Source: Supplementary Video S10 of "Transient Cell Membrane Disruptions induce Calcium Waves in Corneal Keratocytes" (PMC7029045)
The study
The authors use a multiphoton laser to make a small transient plasma membrane disruption in one cultured human or mouse corneal stromal cell, or in one keratocyte within human corneal tissue. They record calcium in that cell and its neighbours, with drugs or media that alter possible calcium sources and signalling routes.

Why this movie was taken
It is one of a mouse-cell set testing where calcium comes from. Cultured primary mouse corneal stromal cells are in calcium-free medium (K-SFM) and were treated with BAPTA-AM (50 µM, 1 h), a membrane-permeable calcium chelator. Green is the calcium dye Cal-520-AM (brighter when calcium rises). The red circle marks the laser target on the source cell (820 nm, one full-power pulse, region 9 µm across). Single panel, 20x objective; 50 scans at 1 per second, about 50 s. No clock or scale bar is printed; the exact pulse time is not stated.

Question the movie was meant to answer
With calcium-free medium and the chelator, does calcium signal change in the wounded cell or its neighbours after the laser pulse, and if so where and when?

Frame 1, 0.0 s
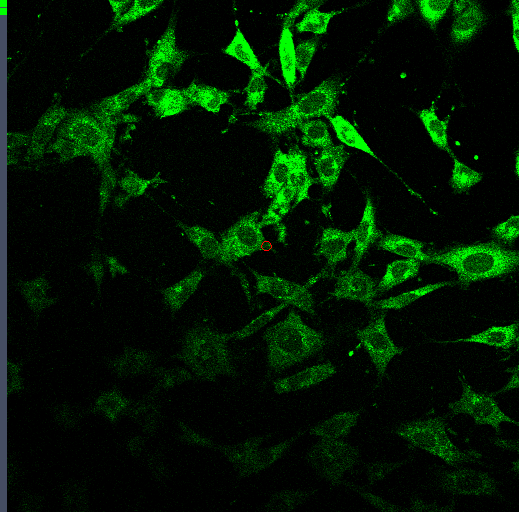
These mouse corneal stromal cells are at rest, spindle-shaped or stellate, with thin processes that reach and often appear to touch their neighbours. In the cornea such cells maintain the collagen matrix and respond to injury. Cells normally hold cytosolic calcium near 100 nM, against millimolar levels outside and a large endoplasmic reticulum store. In other wounded cells, calcium enters through the torn membrane and triggers resealing, while store release can add to the rise; neighbours may respond to released ATP through purinergic receptors or to messengers passing through gap junctions.

Here calcium-free medium removes most of the inward gradient, and BAPTA, freed from its ester inside cells, should bind calcium from any source before much reaches Cal-520. The target lies at the peripheral edge of one cell's cytoplasm, away from its nucleus.

No cell stands out as responding around the target, and the source cell resembles its neighbours, with Cal-520 signal in the cytoplasm and a dimmer nucleus. Some distant cells are much brighter, but one frame cannot separate higher calcium from greater dye loading, cell thickness or focus. Dye signal despite BAPTA is therefore a baseline, not evidence of a calcium rise; each cell must be compared with itself over time.

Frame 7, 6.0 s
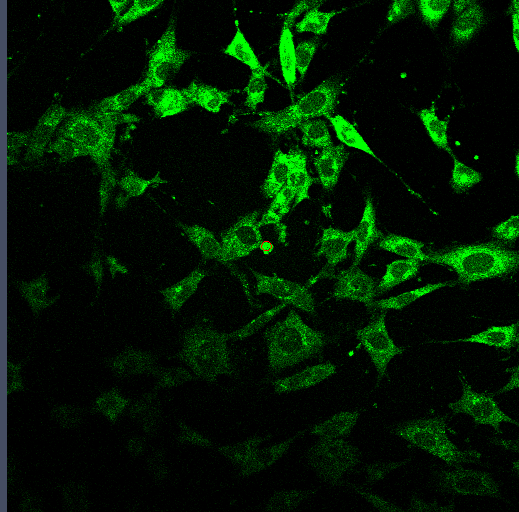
The laser has wounded the source cell, but no calcium rise follows yet. Between the first two scans a bright spot appears at the targeted edge, so the pulse probably fell in that second. The spot is about 11 µm across, slightly wider than the 9 µm target, and bulges past the former cell edge; it does not grow through 6 s.

Free calcium or mobile Cal-520 would normally spread over several micrometres within about a second. A fixed spot therefore probably reflects laser-altered, fluorescent material or dye trapped in a bleb or damaged cytoplasm, though calcium held locally is possible.

The source cell's nucleus goes the other way: its Cal-520 signal falls from 2 s and is down by about a quarter at 6 s. Soluble dye leaking through the wound could do this, as could a fall in nuclear calcium.

Neighbours show no sudden or sequential brightening. In the study's calcium-free mouse movie without BAPTA, the source cell brightens more than twofold in the scan after the start, so calcium-free medium alone does not silence the wounded cell. Here BAPTA probably binds the calcium that would otherwise appear.

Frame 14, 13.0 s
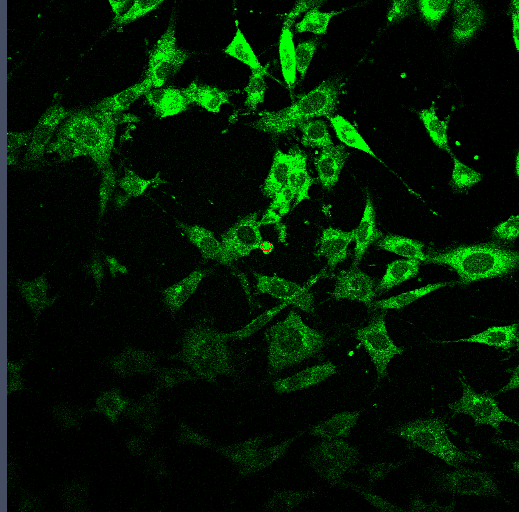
The wounded cell still shows no calcium rise across its body about 12 s after the probable pulse, but it is changing. Its nucleus has lost about a quarter of its starting Cal-520 signal and holds at that lower level from 6 to 13 s, while the cytoplasm as a whole changes little. The nuclei of neighbouring cells do not dim in this way, so bleaching or a field-wide focus shift is unlikely. Some soluble dye has probably left through the wound, leaving dye that is bound or held in organelles; a lower nuclear calcium could look the same.

From about 8 s the strip of cytoplasm beside the wound brightens by a third or more. This may be calcium rising locally or cytoplasm and organelles packing toward the damage; the dye cannot choose.

The wound spot neither spreads nor fades, which favours altered material or trapped dye over a brief calcium signal.

No neighbour shows a calcium transient. In other cells, ATP from a wound or messengers crossing gap junctions often raise neighbours' calcium within seconds. Cells on one side of the field are slowly gaining signal, but smoothly and from the start of the movie, which does not look like a response to the wound.

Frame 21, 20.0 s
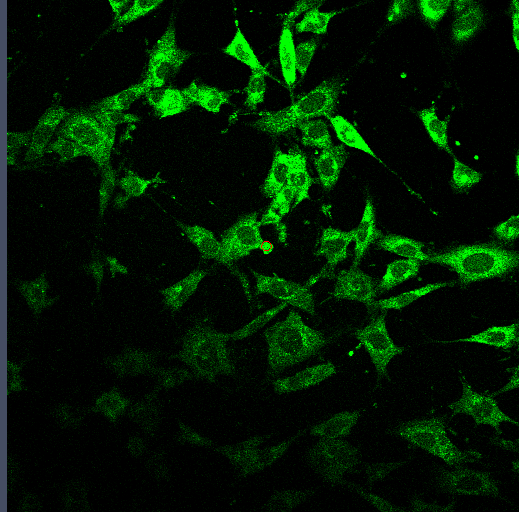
Calcium now rises in the wounded cell, late and briefly delayed behind the wound rather than at once. The source cell's Cal-520 signal starts up at about 14–16 s and climbs to 20 s. Its nucleus gains about 80% over its 13 s level, while the cytoplasm, which keeps more fixed background dye, gains some 10–20%. The rise reaches half its height near the nucleus and the wound side by 15–17 s and on the far side of the cell about 2–3 s later, so it appears to cross the cell at very roughly 5–10 µm per second.

A focus shift would move nuclear and cytoplasmic signal in opposite directions; here both rise, and the cell touching the source cell does not change with it.

With little calcium outside, release from stores is the likelier source, perhaps helped by trace entry through the wound. If soluble BAPTA is leaking out with soluble dye, the weakening buffer could explain the delay; that is a guess. In laser-wounded MCF7 cells in calcium-containing medium the peak comes about 5–7 s after injury [PMC7895973].

The strip beside the wound brightens further. No neighbour shows a transient, so the signal stays inside one cell.

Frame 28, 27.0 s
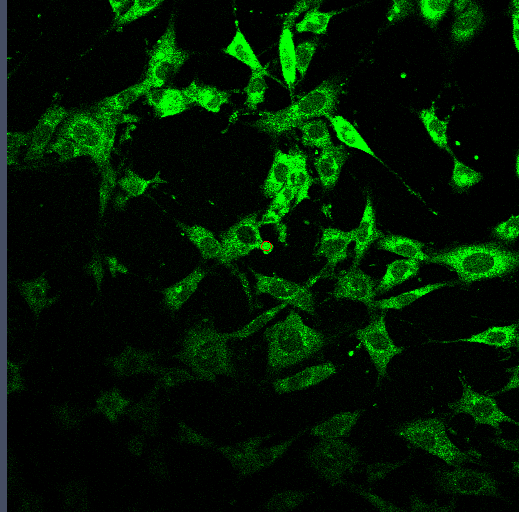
The source cell's calcium rise peaks at about 20 s and is over by 27 s. Nuclear Cal-520 signal falls to half of its gain by 24–25 s and returns at 27 s to about its level before the rise; the cytoplasm, including the far side, follows over the same seconds. From first rise to recovery the transient lasts roughly 12 s. The smooth rise and fall over many scans in one whole cell is a calcium transient, not flicker. Remaining BAPTA, pumps returning calcium to stores or out of the cell, and exhaustion of the released calcium could each end it.

No neighbour follows, neither the cell touching the source cell nor the bright cluster beside the wound. The source cell thus raised its own calcium without a detectable response in others. Either it sent too little ATP or gap-junction messenger, or BAPTA in the receiving cells bound the calcium it mobilised.

The strip beside the wound does not recover with the rest of the cell but stays bright. That persistence fits packed cytoplasm or trapped dye better than free calcium. The spot remains compact, and the cell keeps its outline, so it has not visibly lysed.

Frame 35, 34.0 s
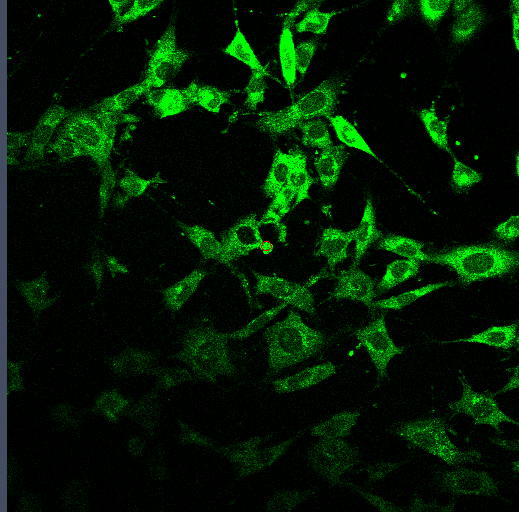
The source cell has passed its transient and now loses more nuclear signal. Between 27 and 34 s the nucleus falls below the level it held before the rise, to about half its starting Cal-520 signal. Perinuclear cytoplasm instead keeps a raised level, so the nucleus stands out as a dark disc. A second calcium rise would brighten the nucleus too, so none is under way.

This resumes the nuclear loss that began within seconds of the pulse and was masked by the transient. The likeliest reading is soluble dye still leaving through a wound that has not resealed, with organelle-held or bound dye staying around the nucleus. A fall in nuclear calcium could contribute. In cultured MDCK cells a persistent loss of cytosolic dye is taken to mean failed resealing [PMC3413670], but this movie has no membrane or calcium-insensitive marker to test that.

The spot at the wound remains compact. Neighbours show no transient. Cells on one side of the field continue their slow gain while some on the other side dim, a pattern that follows place in the field rather than distance from the wound and is probably optical.

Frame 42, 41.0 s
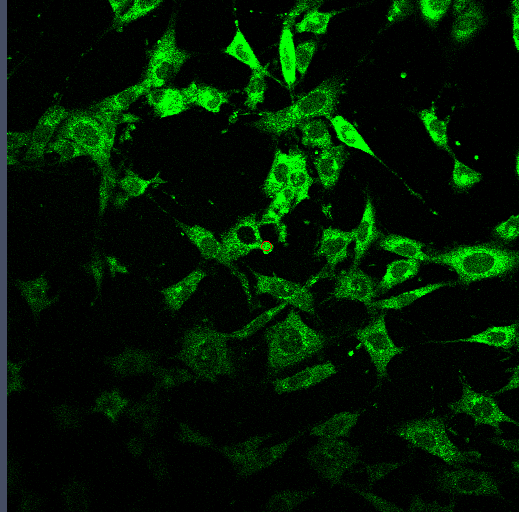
The source cell continues to lose nuclear signal rather than gain calcium. By 41 s its nucleus has fallen to about a third of its starting Cal-520 level, still above the cell-free background, while nuclei in the bright cluster and in more distant cells hold or slightly gain signal. This difference argues against field-wide bleaching. The cytoplasm just around the nucleus has become brighter than at the start, so the cell has not emptied or lysed.

This strengthens, but does not prove, the idea that soluble dye is escaping through an incompletely sealed membrane, leaving mainly dye held in organelles or bound to proteins, perhaps packed closer to the nucleus. In other cells resealing needs outside calcium: most Dictyostelium cells cut without it fail to repair and rupture [PMC4197445]. Calcium-free medium, with BAPTA inside, would therefore probably slow resealing here. A real fall in nuclear calcium or a local change in cell shape could contribute.

The spot at the wound stays compact and is slightly fainter than at first. Neighbours show no transient about 40 s after the probable pulse, only the slow drift across the field, so there is still no detectable intercellular calcium wave.

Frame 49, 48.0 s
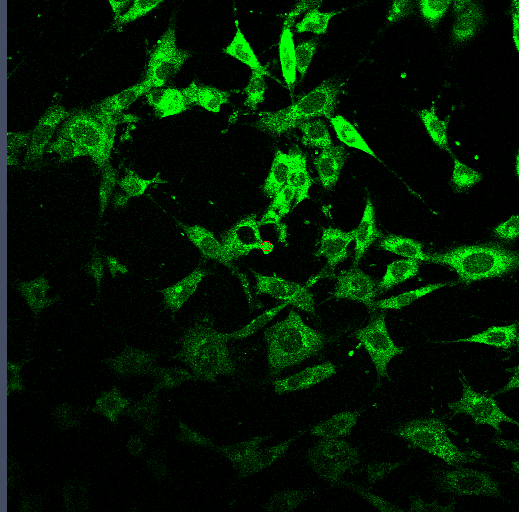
The wounded cell has settled into a steady state with no second calcium rise. Its nucleus holds at about a third of its starting Cal-520 level from 41 to 48 s, so the nuclear loss has levelled off. If soluble dye was leaking, little may be left to lose there, or the membrane may have closed; the dye cannot tell these apart. Cytoplasm around the nucleus and beside the wound stays brighter than at the start. The spot keeps its size but has faded slightly, as bleaching of altered material or of dye in a bleb would do.

No neighbour, including those in the bright cluster, has shown a calcium transient in about 47 s. Many have slowly changed signal: cells on one side of the field are up by roughly 20–40%, some on the other side down by about 10%, smoothly since the first scans, which is probably optical drift.

The calcium response thus stayed within the wounded cell. Calcium-free medium and BAPTA act together, so this movie alone cannot divide entry from store release, but the source cell's delayed transient does show that at least this BAPTA-loaded cell could still report a rise.

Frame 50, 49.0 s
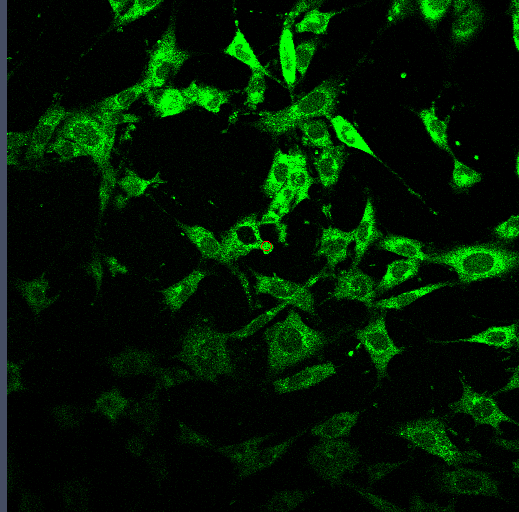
The culture ends as it was a second earlier: no cell raises its Cal-520 signal. The wound spot stays compact, and the source cell's nucleus remains dark within bright perinuclear cytoplasm.

Only one of the two dark, rounded areas beside the target is a nucleus. It holds more signal than the cell-free surroundings even now and rose and fell with its cytoplasm during the calcium transient. The other has been at background level since the first scan and is a cell-free gap framed by the source cell and an arm of the bright cluster. The nucleus therefore most probably belongs to the wounded cell, because this is the only cell that lost nuclear signal after the pulse and the only one that had a transient.

Over about 48 s after the probable pulse, then, the source cell made one small, delayed calcium rise and no wave reached its neighbours. Calcium could still be mobilised in the wounded cell, probably from stores, but it was too weak, or too well bound by BAPTA in other cells, to pass on as a visible signal. Dye loss through the wound remains the likeliest, unproven reason for the dark nucleus.

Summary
Mouse corneal stromal cells form a network of touching processes. In other wounded cells, calcium enters through the tear, stores may release more, and ATP or gap-junction messengers can alert neighbours. Here calcium-free medium reduces entry, and BAPTA should bind calcium from either source.

The pulse probably fell between 0 and 1 s, when a bright spot about 11 µm across appeared at the targeted cell edge; it kept its size to 49 s and faded slightly. The source cell did not brighten at once. Its nucleus lost about a quarter of its Cal-520 signal by 6 s. Then, from about 14–16 s, the whole cell brightened, peaking at 20 s with nuclear signal about 80% above its 13 s level, and recovered by 27 s. Afterwards the nucleus darkened further, to about a third of its starting level by 41 s, while perinuclear cytoplasm became brighter.

No other cell had a transient. Cells across one side of the field slowly gained 20–40% and some on the other side lost about 10%, a smooth trend that follows field position, not distance from the wound.

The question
Yes in the wounded cell, no in its neighbours. The source cell shows one small, delayed transient, from about 14 to 27 s, spreading from the nucleus and wound side to its far side in 2–3 s. It stays within that cell. The study's calcium-free mouse movie without BAPTA (S7) gives a contrast: its source cell brightens more than twofold by 1 s and neighbours follow from about 9–14 s. With calcium added (S6), the source cell also brightens nearly threefold at once, but stays high for longer. Removing outside calcium alone therefore does not abolish the response, and BAPTA probably delays and shrinks it in the source cell and stops its visible spread. This points to calcium stores as one source, but these are single movies of different fields, trace calcium outside is not excluded, and BAPTA could hide small rises in neighbours.

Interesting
1. The wounded cell's calcium rise is delayed by about 14 s. Stores may release slowly against the buffer, or BAPTA may leak out with soluble dye until calcium can show. I am confident of the rise, which lifts nucleus and cytoplasm together and spares the touching neighbour, but not of its cause or source. Emptying stores with thapsigargin before the wound, in BAPTA-loaded cells with EGTA outside, would test it.

2. The source cell's nucleus loses signal from 2 s on, interrupted by the transient, while other nuclei do not. Soluble dye may escape while organelle-held or bound dye remains, or nuclear calcium may fall. I am confident of the darkening, less of the cause. A calcium-insensitive dye inside and propidium iodide outside would separate these; restoring calcium would test whether resealing is impaired.

3. The wound spot persists, and the strip of cytoplasm beside it brightens from about 8 s and stays bright after the rest of the cell recovers. Photodamaged material, a dye-filled bleb or cytoplasm packing toward the wound would fit. I am confident they persist, not what they are. Pulsing dye-free cells and imaging membrane and organelle markers at higher magnification would help.

